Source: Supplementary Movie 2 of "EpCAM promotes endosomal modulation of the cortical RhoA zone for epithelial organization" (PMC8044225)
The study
The authors ask what EpCAM, a transmembrane protein found in epithelial cells, does in single human intestinal epithelial cells (Caco2 line) that are not touching neighbours. They compare control cells (non-target shRNA) with cells in which EpCAM is depleted by a stable shRNA, and look at cell shape, movement, the actin cytoskeleton and contractility.

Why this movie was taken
It shows the EpCAM-depleted cells (shEPCAM; which of the two shRNA clones is not stated) and is the counterpart of a movie of control cells. Cells were treated with mitomycin C for 1 h to prevent division, then seeded at low density on collagen-coated glass. Imaging is phase contrast with a 20x objective, in a single panel; there is no fluorescent marker, so grey levels show only optical contrast. One frame every 6 min for 3 h, starting right after seeding; the printed clock is in hours:minutes. Scale bar 30 µm.

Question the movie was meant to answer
How do the shape and position of single cells lacking EpCAM change during the first 3 h after seeding?

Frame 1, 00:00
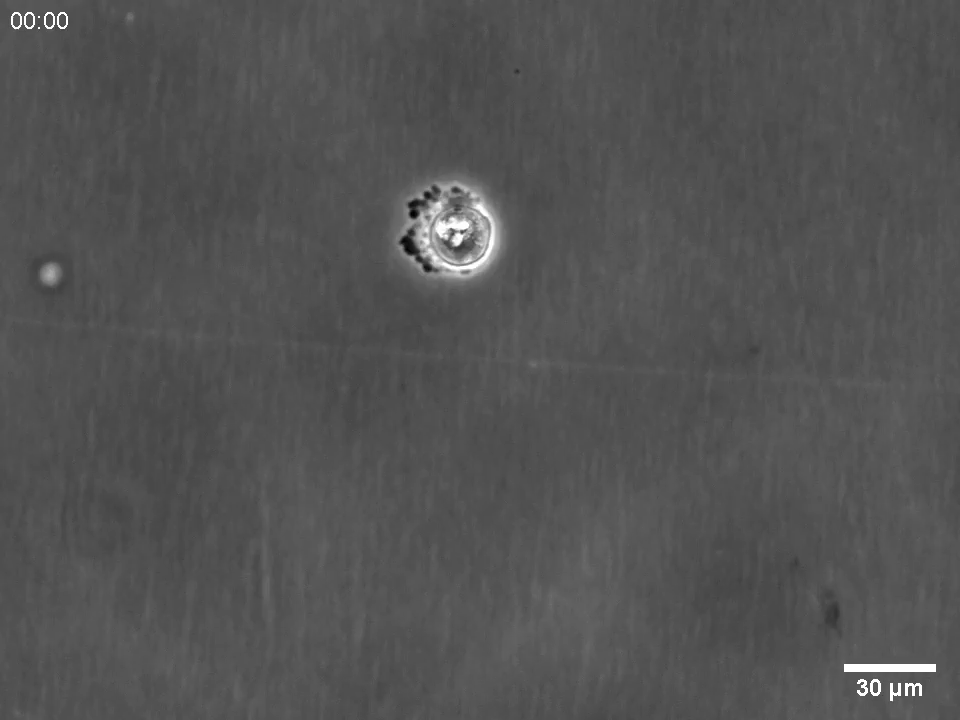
The system is a single Caco2 intestinal epithelial cell, depleted of EpCAM, landing on collagen with no neighbour to hold. In a monolayer, cadherin junctions would help shape it; here its form depends on integrins gripping collagen, actin polymerisation pushing the membrane outward, and myosin II tensing the cortex. A suspended cell is normally rounded by cortical tension, then flattens as adhesions form and actin-driven protrusions spread; breaking that symmetry lets it polarise and crawl. EpCAM is best known at cell contacts, but work in other settings links its loss to raised myosin activity (PMC7563481, PMC6179577), so the test is whether a lone cell without it spreads, holds its shape and moves normally. Mitomycin C makes division an unlikely cause of rounding but does not exclude it: one cell in the control movie still rounds up and cleaves.

At this moment the cell is barely spread: its body is a sphere about 20 µm across, thick enough to be strongly refractile with a bright halo. Its edge is already asymmetric, with rounded knobs one to a few micrometres wide crowding one flank while the opposite side stays smooth. These are probably blebs, where cytoplasmic pressure lifts membrane off the contractile cortex, though small first adhesive protrusions would look similar. One frame cannot show whether they are growing or retracting, or whether this side will lead.

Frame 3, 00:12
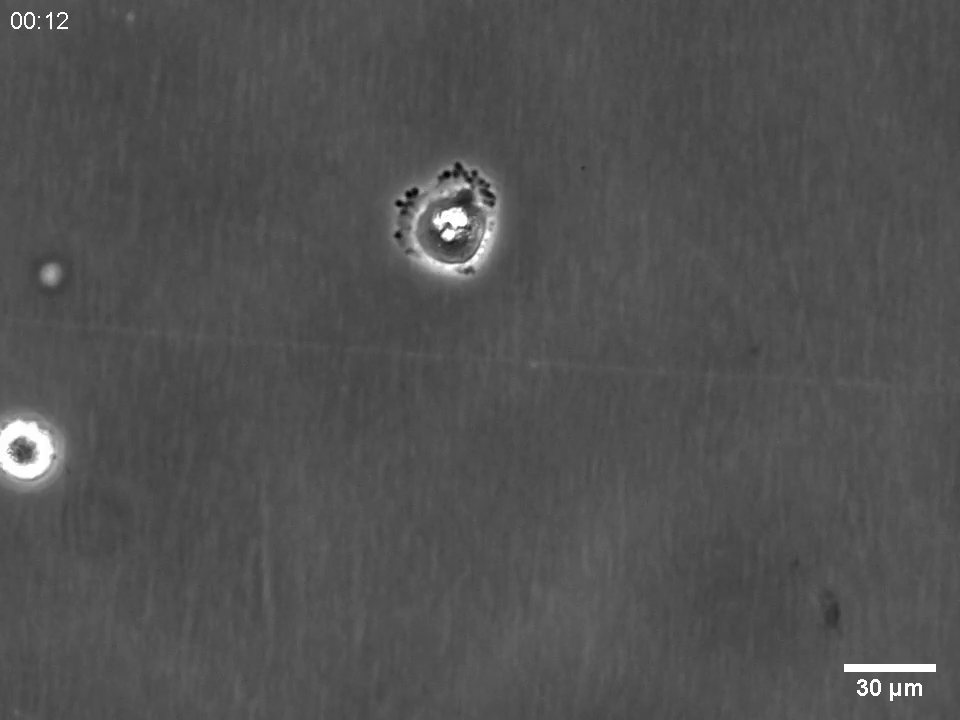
The EpCAM-depleted cell is starting to spread on collagen while its edge stays highly dynamic. Its knobs do not hold their places: over 12 minutes, part of the originally crowded flank thins out while new clusters build on the adjoining side, and a few knobs now dot the previously smooth margin. This turnover favours blebs, although 6-minute sampling is too slow to follow the growth and retraction of one bleb and cannot exclude small adhesive protrusions.

The cell's overall span grows from about 31 to 35 µm, and its round body broadens into a more angular form, as expected if integrin adhesions now anchor parts of the rim against cortical tension. The body shifts only about 4 µm, probably through uneven spreading, so there is no settled leading edge yet.

A second, round, strongly refractile cell has appeared about 155 µm away, still cut by the border of the field. It either settled there from the medium or drifted in loosely attached from outside; nothing yet suggests that it has gripped the collagen. The first cell therefore remains without contacts.

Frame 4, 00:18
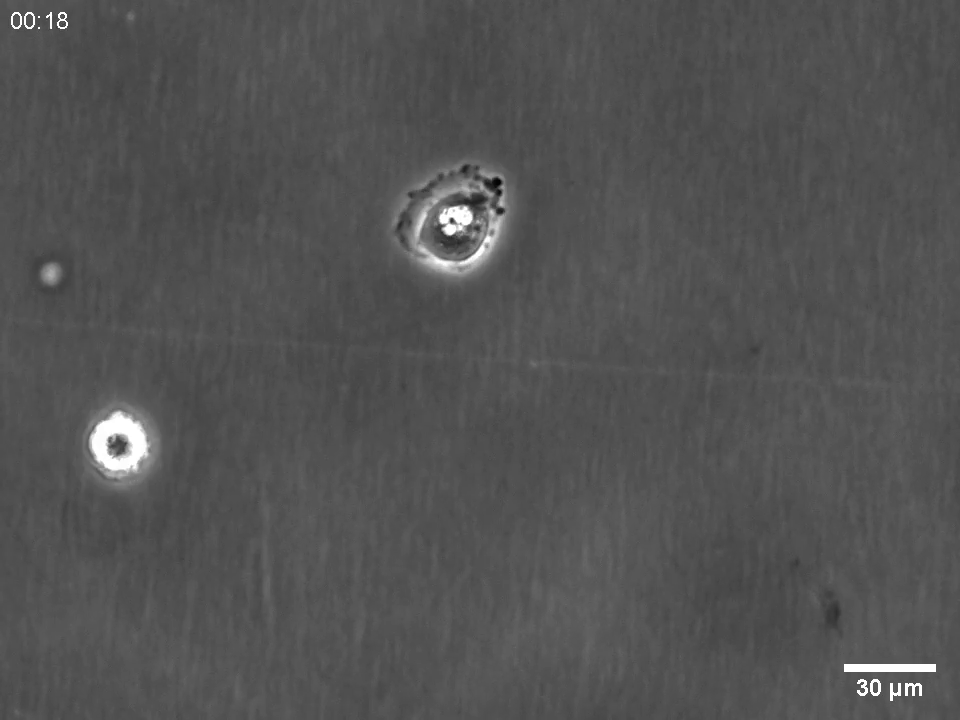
The EpCAM-depleted cell is moving from knob-dominated activity toward a spread rim. On the flank where separate knobs stood at 00:12, a thinner, more continuous margin now skirts the body, while the most conspicuous knobs crowd one pointed corner. Probably branched actin is pushing a flat sheet outward there as new integrin adhesions grip collagen, whereas the corner still blebs or forms small protrusions. The span grows only slightly, to about 36 µm, and the thick body stays almost in place: the cell is spreading unevenly rather than migrating, and the corner is not yet a proven leading edge.

The second cell moves about 31 µm in 6 minutes while staying round and strongly refractile. At about 5 µm/min without spreading, this is most likely passive rolling or drift before firm adhesion, not crawling; fixed background marks rule out stage movement. So it had not settled in place at 00:12. About 130 µm still separates the two cells.

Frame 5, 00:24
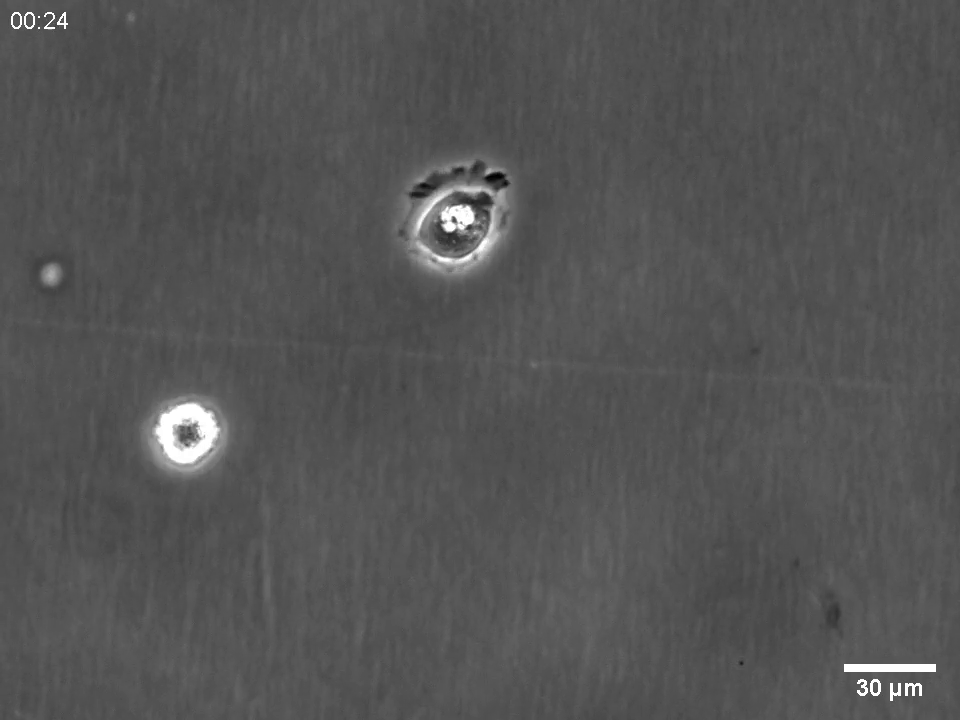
The EpCAM-depleted cell is concentrating its protrusions on one side, an early but still unproven sign of polarity. Along the upper margin, round knobs have given way to fewer, blunt elongated lobes or folds, the longest about 8 µm, while much of the dark knobby edge on the left flank has thinned to a paler rim. This change of form fits a shift from pressure-driven blebs to actin-driven lobes or ruffles, perhaps as the cortex couples to new integrin adhesions; neighbouring blebs merging or flattening could look similar. The span stays near 36 µm and the thick body barely moves, so the cell is reorganising its edge rather than spreading further or crawling.

The second cell is still poorly attached. It travels about 22 µm more, roughly 4 µm/min, yet stays round and highly refractile, which supports passive rolling or drift. About 110 µm now separates the cell centres, so the first cell remains without contacts.

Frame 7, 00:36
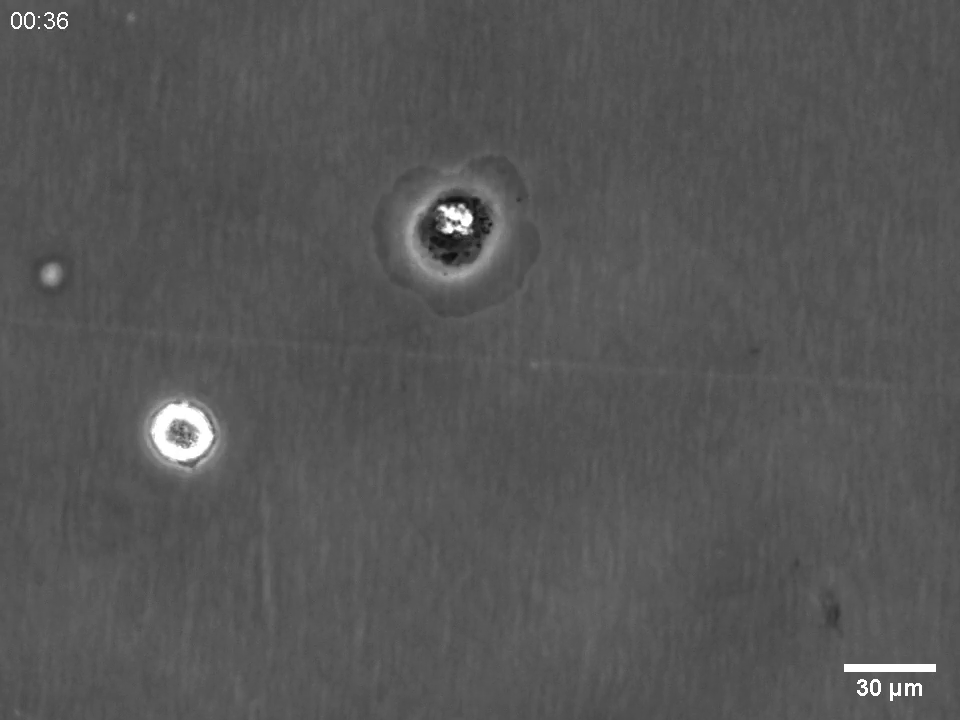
The EpCAM-depleted cell has entered fast, nearly isotropic spreading, fanning a thin, scalloped sheet around its whole circumference. Its span rises from about 36 to 54 µm in 12 minutes, so each edge advances on average about 0.75 µm/min. The lobes first appear ragged and separate, then join into an almost continuous rim, probably as Arp2/3-branched actin pushes the membrane forward and new integrin adhesions on collagen hold the gains against cortical tension. The knobs are gone, so this cell can evidently switch from bleb-like activity to lamellar spreading without EpCAM.

The sheet is now at least as wide, about 16 µm, on the formerly smooth side, so the one-sided bias at 00:24 was transient rather than lasting polarity. The thick body stays central and immobile: this is spreading, not migration.

The second cell has stopped drifting, moving under 2 µm, and a narrow rim with a small point suggests its first adhesions, though it remains round.

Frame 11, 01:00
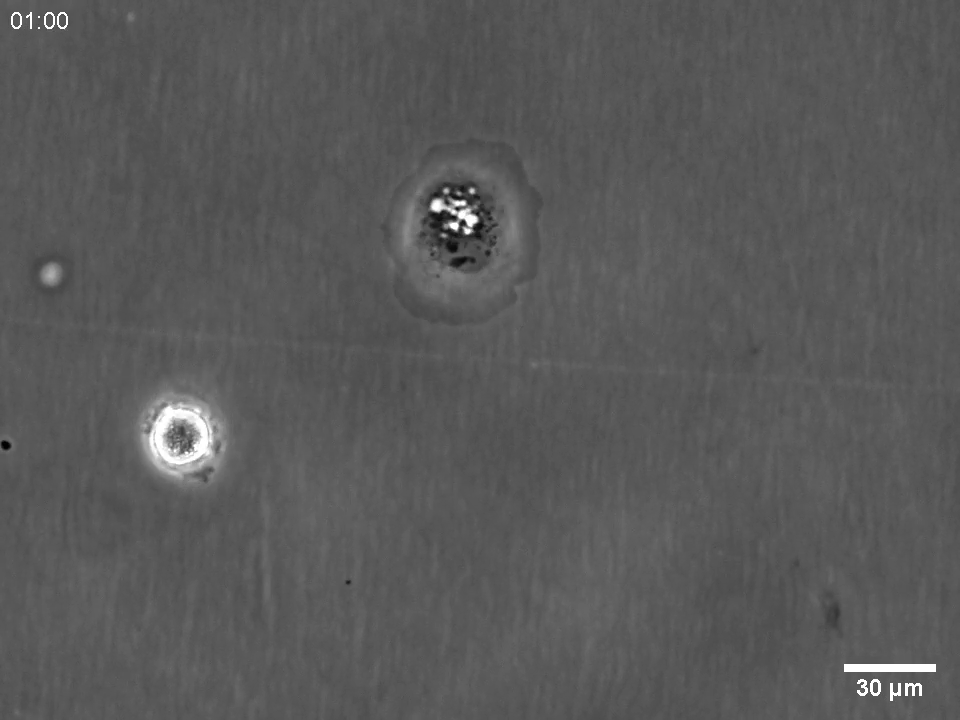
The EpCAM-depleted cell has left fast spreading: its rim now trades local gains for losses while the thick body flattens. Its upper edge advances about 5 to 6 µm, in steady steps from 00:42 onward, and its lower edge about 2 µm. The left margin withdraws about 3 µm and the right gains a little, then gives it back. The sheet thus becomes slightly oval, about 52 by 61 µm. Probably actin-driven protrusion is now balanced locally by membrane tension and myosin contraction, with weakly adherent rim pulled in.

The fading halo around the body and the separating refractile vesicles or droplets show the cell thinning, as cytoplasm settles into the sheet. The body stays put, so there is still no migration.

The second cell, now stationary, grows dark, irregular protrusions that change position around its rim from 00:42 onward. It is probably anchoring and starting to spread, as the first cell did much earlier, which suggests timing set by each cell's attachment.

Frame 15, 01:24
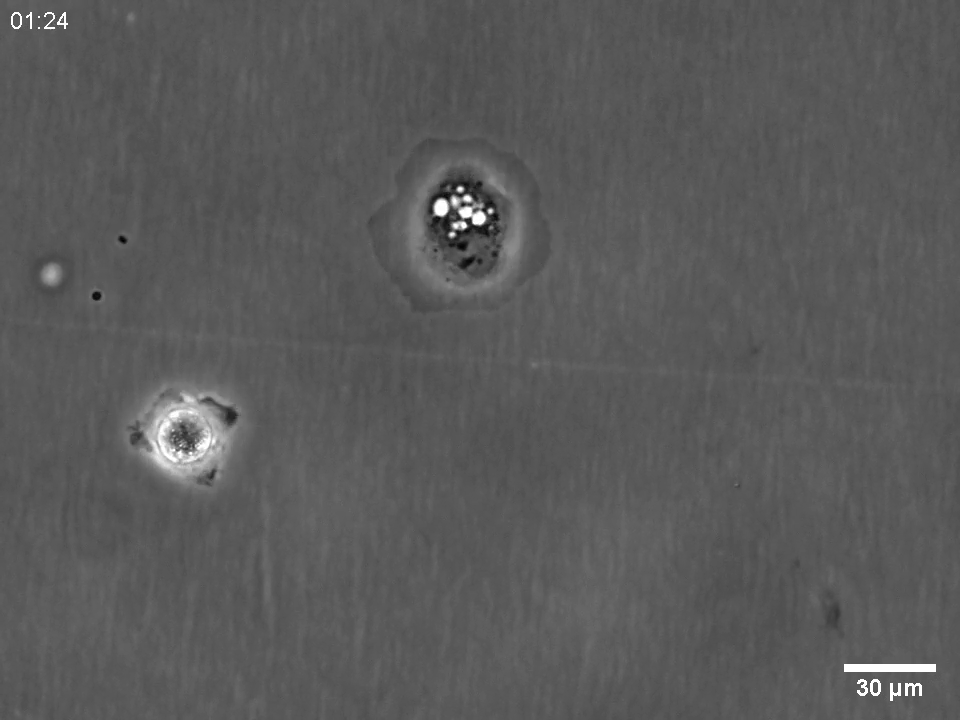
The first EpCAM-depleted cell is reshaping its sheet rather than enlarging it much. It widens from about 52 to 60 µm while its height falls from about 61 to 57 µm. Protrusion shifts along the rim: the lower-left edge becomes a blunt corner by 01:12, then flattens as a left lobe forms by 01:24. The lower margin withdraws about 4 µm, though the body hardly moves. Probably local actin assembly competes with membrane tension and myosin contraction, without yet fixing one front. The vesicles or droplets look rounder and more separate, and a smooth area with dark spots, probably nucleus and nucleoli, is clearer as the cell thins.

The second cell is anchoring at discrete points. A broad ruffle at 01:06 gives way to dark patches, then to an upper-right tip lasting from 01:18 to 01:24, with other corners to the left and below. Concave edges between them suggest adhesions resisting cortical tension. Its span grows from about 27 to 36 µm and its halo weakens, supporting early spreading, by a more angular route than the first cell's even fan.

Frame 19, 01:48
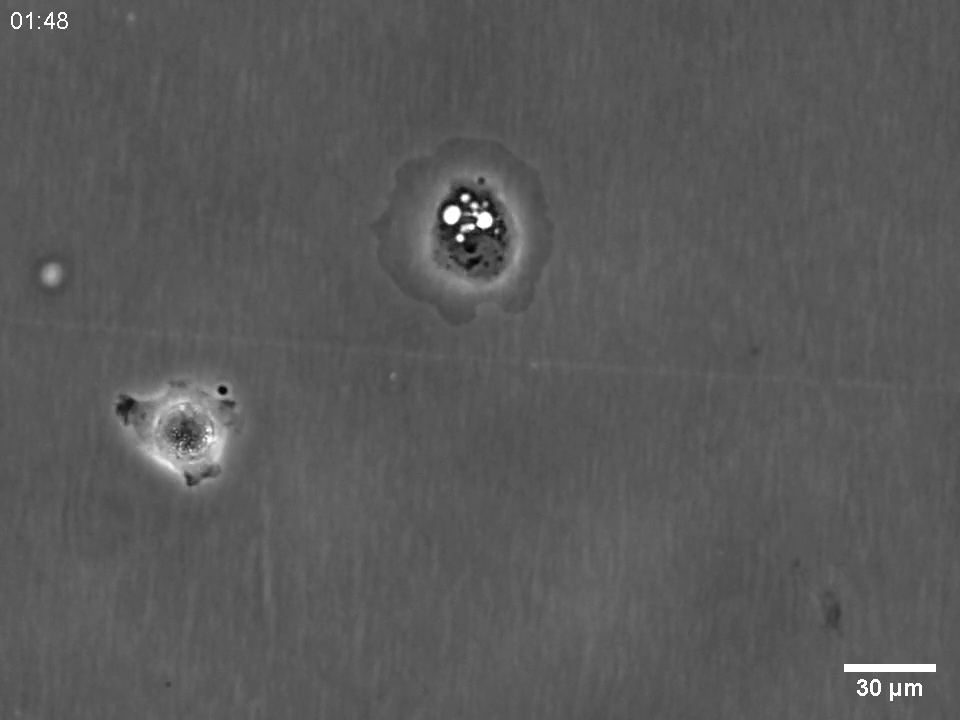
The first EpCAM-depleted cell holds a spread area close to a plateau while its rim keeps remodelling. Its lower edge advances about 7 µm by 01:36, as the left lobe withdraws about 3 µm. The lower edge then loses roughly half its gain and a notch splits it into lobes, while a small point regrows at the left. Such reversals suggest local actin protrusion that adhesions fail to secure against tension and myosin pull. The nucleus creeps about 2 µm to the right and the vesicles about 3 µm right and downward, within an outline whose centre moves only about 2 µm, so no front yet drives migration. Fewer, larger bright vesicles or droplets remain distinct, probably through fusion or swelling, since the nucleoli stay equally sharp and argue against a gross focus change.

The second cell is exchanging its protrusions. The upper-right tip, which I read as an anchor, fades by 01:30; dark ruffles move to the left and top, then by 01:48 a long upper-left corner and a lower one frame a taut edge. Its span reaches about 40 µm, but an hour after its first protrusions it still lacks a fan, so attachment time alone probably does not explain the cells' difference.

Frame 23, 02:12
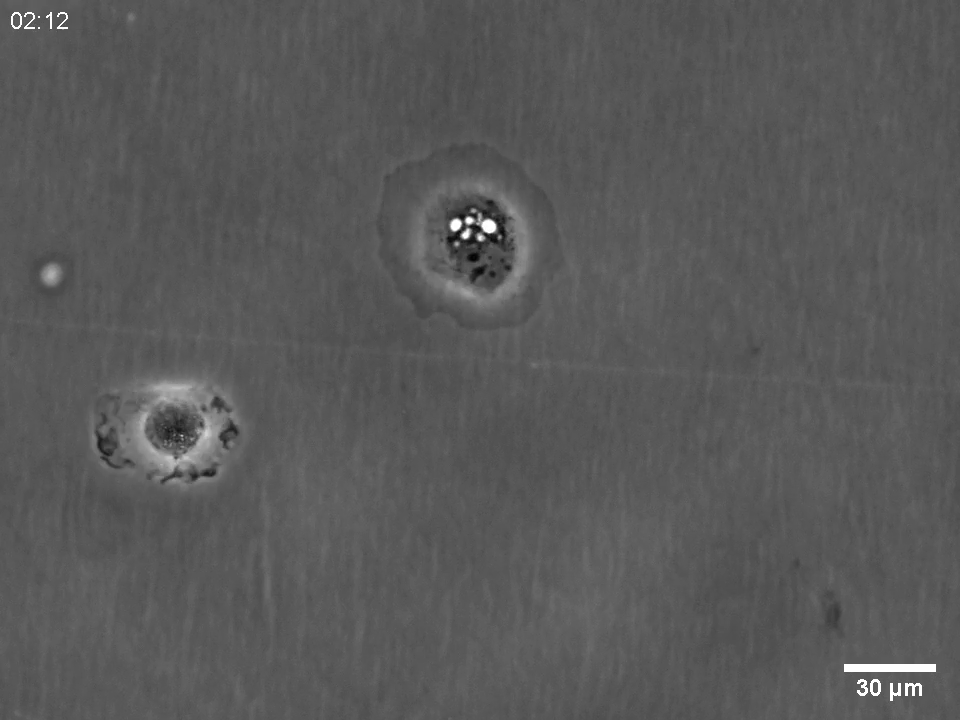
The second EpCAM-depleted cell is replacing its narrow corners with broad, ruffling lobes. Its upper-left corner widens by 02:00 into a left-hand sheet that advances about 7 µm, and by 02:06 thin, dark, curved folds also line the right and lower margins. These are probably ruffles, where actin lifts membrane that has not firmly gripped the collagen. The ruffle-free upper edge stays straight, as if tension spans it between adhesions. The cell elongates from about 40 to 47 µm and its body shifts about 3 to 4 µm toward the left lobe, which may be early polarity. The late fan I found missing may thus be starting, so a delay again helps explain the cells' difference.

The first cell stays near 60 µm across. Its lower notch fills by 01:54 and scallops at the top at 02:06 smooth out by 02:12. Its outline shifts only about 2 to 3 µm, but nucleus and vesicles travel about 3.5 µm down and right within it, so the body is being repositioned before the sheet clearly moves. Granular cytoplasm now extends leftward from its thick centre, probably through further flattening. Its two largest bright vesicles or droplets shrink from about 5 µm wide while the nucleoli stay sharp, so they are probably losing volume or flattening rather than simply fusing or leaving focus.

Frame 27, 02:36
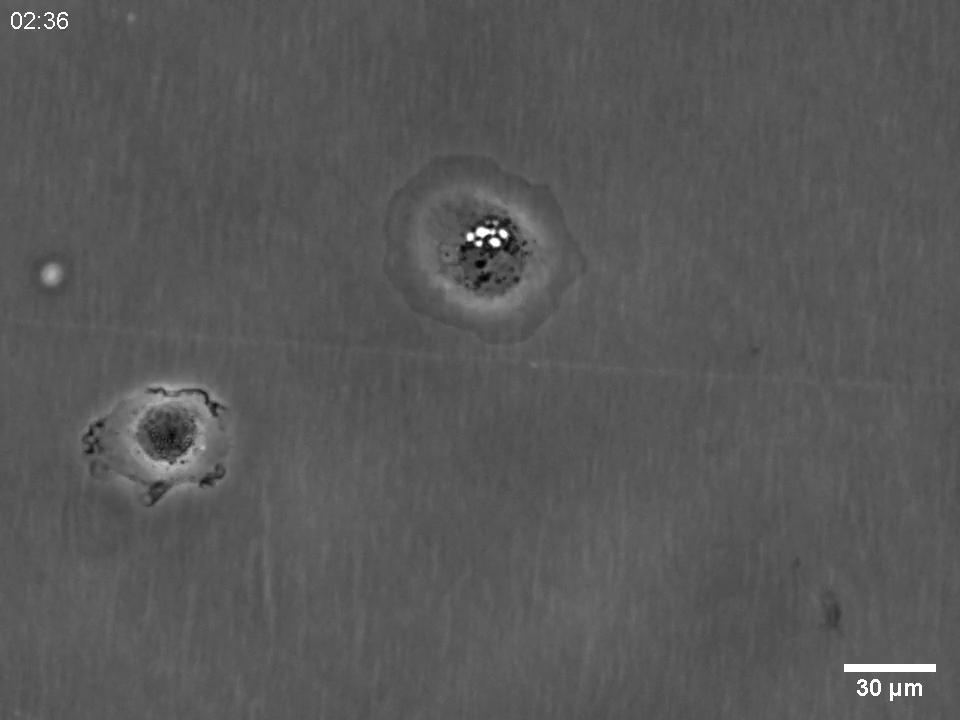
The first EpCAM-depleted cell is shifting as a whole for the first time, which may be the start of crawling rather than more spreading. Its right margin advances steadily, about 9 µm in 24 minutes, and ends in a blunt point, while the lower edge gains about 5 µm and the top withdraws about 3 to 4 µm. The vesicles or droplets follow by about 5 µm. Probably actin assembly now outweighs tension on one side while myosin pulls in the opposite rim, but the sheet still surrounds the cell and earlier biases reversed.

The second cell keeps relocating its ruffles: they line the right margin at 02:18, gather in the lower corners by 02:24, then run along the formerly smooth upper edge at 02:36. Its left tip extends until 02:30, stretching the cell to about 52 µm, before the right edge retracts about 3 µm. The body drifts only 2 to 3 µm leftward, a weak hint of polarity. With its span back to about 48 µm, the fan I thought might be starting has not developed.

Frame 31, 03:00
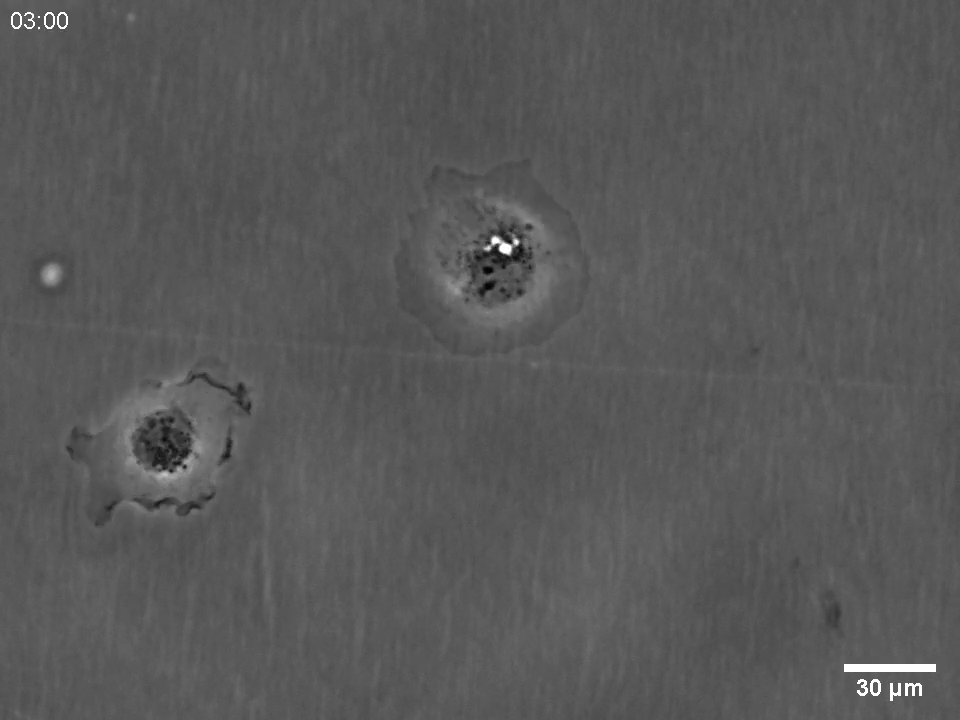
The second EpCAM-depleted cell has begun broad spreading, the fan still missing at 02:36. It stretches diagonally by 02:48, then widens through several lobes, growing from about 48 by 38 to 60 by 55 µm. At 02:42, and more widely by 03:00, a pale, thin sheet reaches beyond the dark upper-right ruffle, probably actin-driven protrusion gripping collagen ahead of lifted membrane. Concave edges between corners suggest tension still shapes it. Its halo fades and dark granules sharpen as the body flattens, shifting only about 3 µm.

The first cell continues its slow shift: left margin withdraws about 4 µm, lower edge gains as much, and the nucleus follows by about 3 µm. Its outline's centre has moved at about 0.2 µm/min since 02:12, the nucleus at only about half that, which fits early crawling with the body lagging. Dark streaks fan from the body toward the withdrawing upper-left side, probably organelles or cytoskeleton stretched as the nucleus leaves. Its right point blunts into a broad edge and the sheet still surrounds it, so polarity remains weak. Two upper corners frame a concave edge, probably where adhesions resist retraction. The cells remain apart. In the control movie a cell that can be followed separately holds an elongated, ruffling shape and travels at about 1.3 µm/min, so weak polarity here fits EpCAM loss, but two cells cannot establish it.

